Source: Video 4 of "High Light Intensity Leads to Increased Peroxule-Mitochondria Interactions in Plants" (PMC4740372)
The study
The authors expose Arabidopsis thaliana seedlings with fluorescently labelled organelles to short periods of high light (850 ± 50 µmol m⁻² s⁻¹), film them by confocal microscopy, and compare wild type with anisotropy1 (any1), a cellulose synthase mutant with reduced cell wall crystallinity and swollen epidermal cells.

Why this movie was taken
It follows peroxisomes in a cotyledon cell (mesophyll, according to the matching figure) of any1 after 4 min of high light. Yellow is YFP-PTS1, a YFP targeted to peroxisomes. Blue is false-coloured chlorophyll autofluorescence, showing chloroplasts; where yellow and blue overlap the signal can look white. No mitochondrial marker is mentioned for this movie. Single panel. The sequence covers about 6 min in 91 frames, so roughly 4 s per frame if evenly spaced; no clock is printed. Scale bar 10 µm.

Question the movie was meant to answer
What do the shape, movement and position of peroxisomes look like over several minutes after a short high-light exposure in this mutant?

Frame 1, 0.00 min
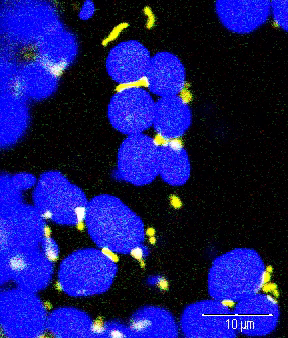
These any1 cotyledon mesophyll cells are being filmed just after light stress, with many peroxisomes pressed against chloroplasts and several drawn out into elongated shapes. Chlorophyll autofluorescence shows the chloroplasts, roughly 6-8 µm across, and YFP-PTS1 fills the peroxisome matrix. The two organelles are metabolic partners: in photorespiration, chloroplasts export glycolate, peroxisomes oxidise it, and catalase removes the H2O2 produced. Mitochondria complete the cycle but are unlabelled here. Peroxisomes usually travel by actin-myosin transport, close to the ER. In other Arabidopsis work, high light or H2O2 prompts them to extend thin peroxules or elongate, sometimes before dividing. The movie tests how their shape, motility and position behave after 4 min of such stress in this wall mutant.

Already, peroxisomes range from compact bodies to rods about 4-5 µm long. One rod is wedged between two chloroplasts, while two others lie free of them, so squeezing between chloroplasts cannot explain every elongated shape. One peroxisome at a chloroplast edge tapers into a thin tail, possibly a peroxule, and a nearby pair could be a constricting peroxisome or simply two neighbours. Overlapping signal probably means peroxisomes lying over or against chloroplasts, not inside them. A single frame cannot show whether these contacts are stable or whether high light caused the elongation.

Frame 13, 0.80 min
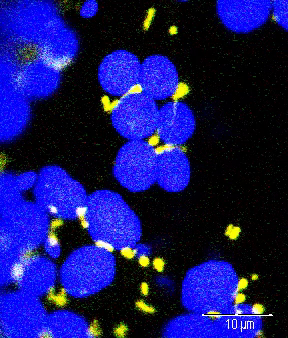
The peroxisomes change shape and travel at very different speeds within one minute, as expected if each is being held or pulled locally. The rod wedged between chloroplasts keeps its bulbous inner end in place while its outer end reaches into the cytosol, bends and hooks, leaving a thin waist. That suggests tethering to a chloroplast at one end and a pull, probably actin-myosin or ER-linked, at the other.

One unattached peroxisome drifts about 9 µm in 48 s to join others near a chloroplast, while a clump entering late apparently covers a similar distance in 8 s, suggesting active transport. Chloroplasts also shift, some by about 4 µm while others stay put, so stage drift cannot explain this.

The earlier tail has shortened, supporting a transient peroxule, and a new faint thread crosses another chloroplast. A crowded group beside the lowest large chloroplast resolves into separate bodies; fission or simple separation would both fit.

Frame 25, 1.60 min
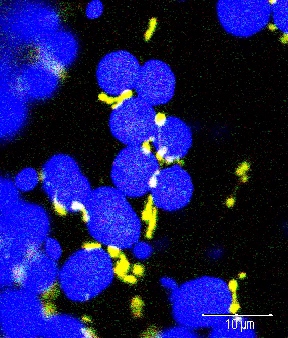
A convoy of elongated peroxisomes is now being carried along the chloroplast chain, probably by myosin on a shared actin route. Rods enter beside the lone rod near the chain's upper end, line up end to end, thread between the chloroplasts, and similar rods emerge at the far end. If they are the same ones, they covered about 26 µm in 32 s, or 0.8 µm/s. The lone rod barely moves, so transport is selective rather than bulk flow. The convoy follows the thread noted earlier, which may be a peroxule lying along that track.

The wedged peroxisome stays anchored, but puts out a second thin arm along its chloroplast, then largely withdraws it, supporting transient peroxule extension.

Beside the lowest large chloroplast, two bodies now share a narrow bridge, so the earlier separation cannot be read as completed fission; a peroxule or incomplete division could join them. Other peroxisomes gather into a cluster near a neighbouring chloroplast without clearly fusing.

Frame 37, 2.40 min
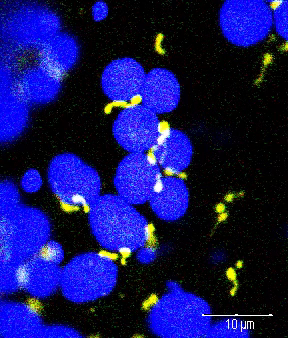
Peroxisomes are remaking and breaking contacts within seconds. The cluster near the chloroplasts scatters within about 16 s, some bodies leaving focus, so it was a gathering without lasting fusion; one member stays docked. The convoy splits: by 1.67 min one rod runs on past a small chloroplast into the dispersing cluster, while the rest crumples into a compact group and settles against the neighbouring large chloroplast. The same route can therefore carry some peroxisomes onward while others stall, perhaps where they become tethered.

Beside the lowest large chloroplast, the bridge parts by about 1.87 min. The upper body keeps a curled tail and stays behind as the chloroplast moves away by roughly 3 µm, so that contact was reversible. Scission and withdrawal of a peroxule would both explain the break.

Out in the cytosol, two bodies linked by a thread draw together in steps, from about 5 µm apart to 4 µm by 1.73 min and 2 µm by 2.27 min, then spread again trailing a fine tail. The thread may be a peroxule shortening, or bodies sliding along ER or actin. The lone rod bends and drifts only about 2.5 µm, whereas the wedged peroxisome remains anchored with one extended arm, its second arm now gone.

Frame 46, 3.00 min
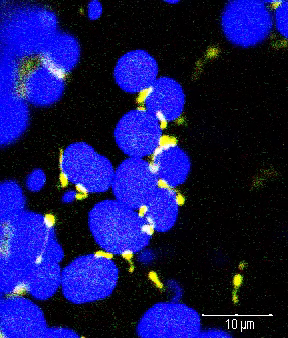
A peroxisome that had only drifted is now transported, a wedged one draws in, and others arrive from the cytosol and dock along the chloroplast chain. The lone rod, which has moved slowly since the start, turns, meets the upper chloroplasts and crosses one, covering about 6 µm in 8 s. That matches the convoy's speed, so its slowness was temporary, probably ending when it engaged actin-myosin.

The wedged peroxisome pulls back its long arm between 2.67 and 2.93 min as the top chloroplast moves away from its neighbour below. It shortens from about 6 to under 4 µm but is not yet round: a stubby rod remains in contact, with a small second body touching its lower end. Loss of an outward pull or shifting chloroplasts could explain this.

Two cytosolic bodies approach the chain, tails toward it, and settle there; one forms a dumbbell with a docked peroxisome, whether by contact or continuity is unclear.

Elsewhere, a peroxisome extends a roughly 4 µm peroxule-like thread along its chloroplast's flank, and a thread about 6 µm long joins two bodies across the lower-left chloroplasts. Peroxule-like extension therefore continues while other arms retract.

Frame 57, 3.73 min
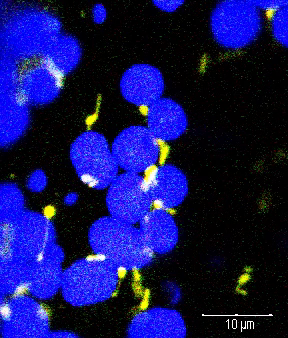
Peroxisomes are moving along the chloroplasts while staying tied to them. The one with the thread on its chloroplast's flank slides round to the chloroplast's tip, about 9 µm in 44 s, mostly before 3.47 min and further than the chloroplast's own turning would carry it. The thread leads, projecting some 4 µm into open cytosol, so it does not need the chloroplast as a support. Myosin or ER pulling at its tip could tow the body behind; the movie cannot show the force.

The wedged peroxisome comes apart between 3.13 and 3.27 min. A compact body about 1.6 µm across stays docked, while the lower part, more than half of the former area, slides away along the next chloroplast. Fission or the parting of two closely packed peroxisomes would both fit. The departing part meets another peroxisome, probably the former lone rod, and they form a hook, then a bent rod; fusion is unproven.

The dumbbell stretches by 3.13 min, and by 3.27 min only its inner body remains docked, so that link was reversible. A tailed newcomer runs past along the chain's flank, and elongated bodies stream from its lower end. The chain's chloroplasts shift about 2-3 µm, carrying the compact wedged peroxisome, while those beside the still-persistent 6 µm thread hardly move.

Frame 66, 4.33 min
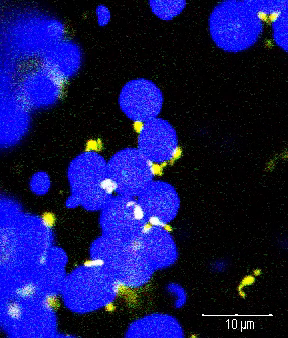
Peroxisomes along the upper chain are drawing in their extensions and settling onto chloroplasts as the chain compacts. The thread leading the peroxisome at the chloroplast tip shortens from about 4 to 2 µm by 4.27 min, then folds away as the body closes onto the chloroplast. A short stalk linked the two throughout, so a tether probably pulled it in once the outward pull weakened.

The chain's chloroplasts, including the large one near its lower end, slide 2-3 µm together onto the lowest chloroplast, which moves less than 1 µm. The compact wedged peroxisome travels with them, still attached. The peroxisome at the tip chloroplast's opposite end instead slides along its flank into the junction with its neighbour, against the direction in which the chloroplast turns, so contact permits movement.

The bent rod comes apart between 3.93 and 4.00 min, leaving one docked body while the rest moves down the chain; this argues against lasting fusion. By 4.33 min a newcomer is linked to that body by a beaded thread, probably a peroxule. A tailed peroxisome in open cytosol stays put, so pausing needs no visible chloroplast contact.

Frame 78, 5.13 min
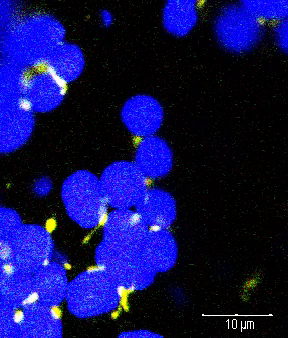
The peroxisome that had closed onto the chloroplast tip now slides into the cleft between that chloroplast and its neighbour, following its surface without obviously leaving it. It enters by 4.73 min, joining the peroxisome already there; the two patches give way to one strip by 4.87 min. By 5.00 min a body sits at the cleft's far mouth, with an arm about 4-5 µm long reaching into the cytosol. Actin-myosin or ER traction could draw peroxisome membrane through this narrow gap, but which peroxisome emerged, or whether they joined, is unresolved.

The beaded link breaks within 8 s, whereas the lower-left thread persists, so connections differ greatly in lifetime. Between the middle chloroplasts, a curled tail and a three-lobed body both become compact. At the chain's lower end, by contrast, a forked group stays anchored to the chloroplasts while its arms swing together, fitting local tethering.

The upper chloroplasts move another 2-3 µm toward the lower ones, still carrying the compact wedged peroxisome.

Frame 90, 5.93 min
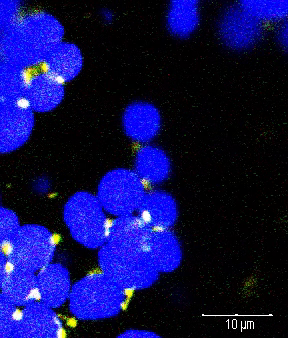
Some peroxisomes are changing or leaving their chloroplast contacts or shortening, while others keep streaming past. The body with the cytosolic arm leaves the cleft and covers about 5 µm by 5.27 min, curling round to meet a peroxisome docked on the lowest chloroplast. It then slows, trailing a thread about 3 µm long back toward the cleft, probably a peroxule still tethered behind. By 5.73 min that thread is gone and the body moves again, sliding about 6 µm round the edge of the lowest chloroplast in 12 s; by 5.93 min it is no longer seen there. Loss of the rear tether may have freed it to follow the chloroplast surface.

The forked group sends a rod over its chloroplast. The rod separates by 5.53 min and shortens into a tailed body, leaving a simpler rod anchored behind; fission or loss of contact would both fit. In the upper-left cluster, a 4 µm strip wedged between chloroplasts becomes compact between 5.40 and 5.53 min, so confinement alone does not maintain elongation.

From 5.53 min, what is probably one peroxisome travels some 20 µm down the chain in 24 s. This matches the convoy's 0.8 µm/s and suggests that myosin transport continues. The left chloroplast moves about 3 µm downward, further than its neighbours, and a two-lobed peroxisome now occupies its junction.

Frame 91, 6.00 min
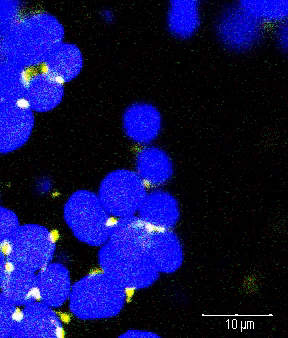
In the last 4 s, several peroxisomes shorten or draw closer to chloroplasts, while those in the upper-left cluster hardly change. The two-lobed peroxisome at the left chloroplast's junction rounds up from about 2.5 to 1.6 µm, so its lobes were not two separating daughters, unless one left focus. The elongated body at the lowest chloroplast's tip shortens by about 1 µm, to roughly 2 µm, with its base still attached, fitting retraction toward a tether.

Between the right-hand chloroplasts, the peroxisome that came down the chain appears to slow, shifting only about 2 µm into the cleft, where it lines up with a smaller one as a 3 µm strip. Close packing is likelier than fusion: earlier pairs often came apart, and elongated peroxisomes in an Arabidopsis fission mutant were never seen to fuse [PMC3721060].

Overall, these any1 peroxisomes alternate between docking, extension and rapid transport, probably through changing balances of tethering and myosin or ER pull. Without unstressed or wild-type cells here, neither high light nor the wall mutation can be assigned as the cause.

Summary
Peroxisomes in this any1 cell alternate between docking on chloroplasts, stretching and rapid transport. Contact with chloroplasts is known to support photorespiration, while myosin on actin, close to the ER, probably supplies the pull.

At 0.00 min some peroxisomes are rods about 4-5 µm long, both wedged between chloroplasts and free. Around 1.60 min a convoy passes along the chloroplast chain at about 0.8 µm/s and then splits, part docking and part moving on. The wedged peroxisome stays anchored, extends and withdraws arms, and becomes compact only when its lower part separates at 3.13-3.27 min. Bridges and clusters form and break throughout. By 3.73 min one peroxisome has slid round its chloroplast behind a thread about 4 µm long. That thread is drawn in by 4.33 min, and an arm emerges from the neighbouring cleft by 5.00 min; the body bearing it later slides round the lowest chloroplast. Transport continues after 5.53 min, but at 6.00 min most in-focus peroxisomes are compact and sit at chloroplast edges or junctions. This behaviour fits a shifting balance between tethering and traction, neither of which is labelled here.

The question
Over six minutes the peroxisomes are variable in shape, with rods, tailed bodies and peroxule-like threads that usually extend and retract within seconds to a minute or two, although one thread across the lower-left chloroplasts lasts about three minutes. Their movement is intermittent: docked or paused bodies coexist with fast ones. Many sit against chloroplasts, particularly in junctions, although others stretch or pause in open cytosol.

The movie answers the descriptive question clearly: 0.00 min shows rods, 1.60 min arms and the convoy, 3.73 min threads, 5.13 min the cleft arm and 6.00 min compact docked bodies. It does not settle the cause, because it contains no unstressed or wild-type cell, and a single optical plane can hide departures, fusion or fission. In the study's low-light movie most peroxisomes are round, which makes the elongation here notable, but that is a different seedling not described as any1 and a different kind of view, so light and mutation remain unseparated.

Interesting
First, thin extensions can precede body movement, as at 3.20-3.47 min, and then fold back toward a chloroplast, as by 4.33 min. Peroxules may explore or tow as well as reach for contacts. Confidence is moderate for the sequence and low for the mechanism. Dual imaging of ER and actin, with myosin inhibition, would test it.

Second, the chain of chloroplasts compacts downward: the top one moves about 5-6 µm between 3.73 and 6.00 min, carrying its docked peroxisome, against less than 3 µm for the lowest, while the upper-left cluster hardly moves. This could be light-driven chloroplast relocation, streaming or a response to the imaging laser. The movement is fairly certain, its cause is not; phototropin mutants and reduced laser exposure would help.

Third, extended peroxisomes become fewer: bodies or touching groups longer than 2.5 µm fall from about half of those in focus in the first minute to under a third in the last. This could reflect recovery from stress, but confidence is low. Fewer peroxisomes are in view by then, and the paused cytosolic one and the upper chloroplasts blur while the upper-left cluster sharpens, so a changing focal level probably explains part of it. Time-lapse z-stacks of any1 and wild type, with and without high light and with an H2O2 sensor, would test this.

